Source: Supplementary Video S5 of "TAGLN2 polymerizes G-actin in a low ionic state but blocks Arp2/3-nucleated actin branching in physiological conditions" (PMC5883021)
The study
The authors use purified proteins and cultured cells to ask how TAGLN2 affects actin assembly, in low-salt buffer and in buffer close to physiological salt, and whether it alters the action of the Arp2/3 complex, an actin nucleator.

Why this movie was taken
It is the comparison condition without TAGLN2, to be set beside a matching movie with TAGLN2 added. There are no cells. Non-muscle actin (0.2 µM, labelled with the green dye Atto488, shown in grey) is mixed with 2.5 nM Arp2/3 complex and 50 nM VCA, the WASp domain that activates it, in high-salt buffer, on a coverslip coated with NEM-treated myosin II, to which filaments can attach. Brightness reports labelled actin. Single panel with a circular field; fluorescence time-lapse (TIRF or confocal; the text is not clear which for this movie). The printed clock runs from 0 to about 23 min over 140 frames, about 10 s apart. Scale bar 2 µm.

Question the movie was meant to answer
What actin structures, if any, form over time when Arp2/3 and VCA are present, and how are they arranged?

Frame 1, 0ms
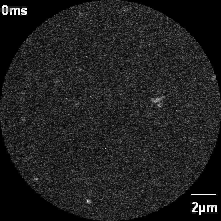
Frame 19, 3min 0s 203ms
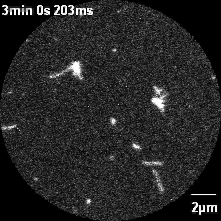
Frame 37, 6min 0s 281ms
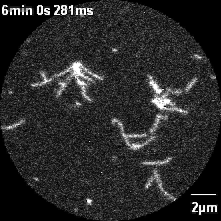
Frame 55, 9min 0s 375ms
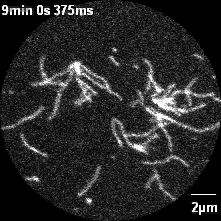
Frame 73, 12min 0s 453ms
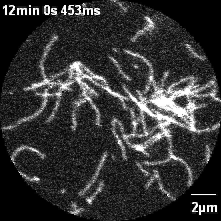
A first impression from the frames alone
Compact actin spots stay dormant for minutes, then filaments appear on or beside them. Seen: the bottom and lower-left spots are present in the first frame and show no resolvable arm for about 8–10 min. The lower-left spot then elongates into a short curved piece at about 8:30–9:50. The bottom spot gains an arm between 10:30 and 11:10, and the arm's angle changes by 11:40 as if pivoting on the spot. A filament also appears beside the top-centre spot at about 8:30–9:00, and two earlier spots lie on the path of the curved filament. Inference: the spots may be dormant or capped seeds, actin–Arp2/3–VCA aggregates that nucleate late, or sticky sites that catch passing filaments. A free seed would be expected to elongate at once, so the long delay is not explained by the background.

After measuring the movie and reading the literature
A waiting actin dot later carries a filament
Of three actin dots named by the first reader, one stays short for about 11 minutes and then carries a filament that appears within 10 seconds, one brightens before slowly growing an arm, and one only has a filament start nearby; whether the wait has anything to do with the Arp2/3 nucleator is not settled.

Against the reading first: the one clean control without Arp2/3 or TAGLN2 (S3) gave no tracked dot waiting 8 minutes (0 of 12, against 6 of 25 here), so it is not shown that such waits occur equally without Arp2/3. The decisive tests, labelled Arp2/3 and matched omission, cannot be run on these files.

Actin filaments in this assay grow from seeds caught on the glass, so a dot that waits before sprouting deserves a check. Of the three named dots, one fits. The bottom spot shows no resolved arm to frame 65, with only modest brightness change. At frame 66 it carries an arm about 1 µm long; the arm swings from 5 to 57 degrees with its base fixed, reaches about 1.9 µm, then stops lengthening. The lower-left spot nearly trebles in brightness in one frame at about 6:20, then from frame 51 extends an arm smoothly at about 10 nm/s. The filament near the top-centre spot starts 0.88 µm away and does not visibly join it.

Some suddenness reflects what is in view. Filaments on the glass lengthen at 6-16 nm/s, yet whole filaments of about 2 µm appear in one frame at frames 44 and 47, and one step bridges two central spots at frame 24. S3 shows two such arrivals without Arp2/3. I infer growth outside the imaged layer followed by capture; this was not imaged. It applies to one of the three named spots, as the other two show gradual growth.

Nor does it remove the delay. Extrapolated at 10 nm/s, the bottom arm began near frame 60, leaving about 9.5-10 minutes without growth. Ordinary stalled seeds are the favoured account: two short stubs in S3 stay short by eye, and long waits were tracked in S2, S4 and S6, though not checked individually. The stubs are not round dots, and the tracker disagreed about one.

Isolated starts were not more frequent within 1.5 µm of spots than chance, though their median distance was shorter (p=0.037).

The source paper plots non-extending seeds (Fig 3d) and circles initial seeds (Fig 3e), but gives no waits and uses this assay only for branch density (Fig 5e). Published Arp2/3 asters that sprout later need fascin.

Verdict: a real wait in one spot and a shorter one in a second, most likely stalled seeds plus late landing; cause untested, low interest.

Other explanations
1. Actin-Arp2/3-VCA aggregate nucleating late: about 15%. For: no wait >=8 min by tracker in the clean control S3 (0/12); the bottom spot holds about 0.5 µm worth of actin in a small area (approximate because of clipping). Against: long tracker waits in S4 and S2 without Arp2/3 (unvetted, TAGLN2 present), two stalled stubs in S3 by eye. The decisive tests, labelled Arp2/3 or VCA and omission in the same session, cannot be run here.
2. Sticky site catching an unrelated filament: about 15%. For: one-frame arm at bottom, one-frame brightening at lower-left. Against: the lower-left arm grows smoothly from the spot; no isolated start lay within 0.5 µm (arms on spots excluded).
3. Spot is the foot of an upright or looped filament: plausible for the pair joined at frame 24; neither shown nor excluded for the bottom spot.
4. Stall by NEM-myosin attachment, light damage or trace capper: possible causes within the favoured account; not separable.
5. Splice or drift artefact: rejected; neighbours stay still, no duplicate frames.
Remaining about 10%: something else.

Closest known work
Nearest opened: PMC5883021 (the source) plots seeds that do not extend (Fig 3d) and initial seeds (Fig 3e). What is left as new: wait times for individual spots, and one spot in the Arp2/3 condition seen to wait and then carry a swinging arm. PMC2538570 (opened, passages only): Arp2/3-VCA asters from which bundles emerge later; differs in being large asters with a fascin-dependent step. PMC3762362 and PMC10216264: abstracts only; branch-start timing on a mother filament, and crowding effects on elongation. PMC1305047 and PMC64997 could not be opened. That pauses and landing are familiar in such assays is general knowledge, not read here.

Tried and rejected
Excess of starts beside spots: not above chance at 0.5, 1.0, 1.5 µm, but the median distance was shorter than random (p=0.037), unresolved. Hidden growth as the whole explanation of the bottom delay: rejected, about 1-1.5 min of 11. Hidden growth for the lower-left arm: rejected for the visible part, which is gradual. First-minute tracker waits for top-centre (74 frames) and faint (81) spots: not used, filaments cross them. The tracker's S3 result (0/12) conflicts with my reading by eye of two stubs; not reconciled. My earlier wording that long waits "repeat in 4 of 5 movies" is withdrawn as unvetted. Searches for paused or stalled actin seeds gave no direct match.

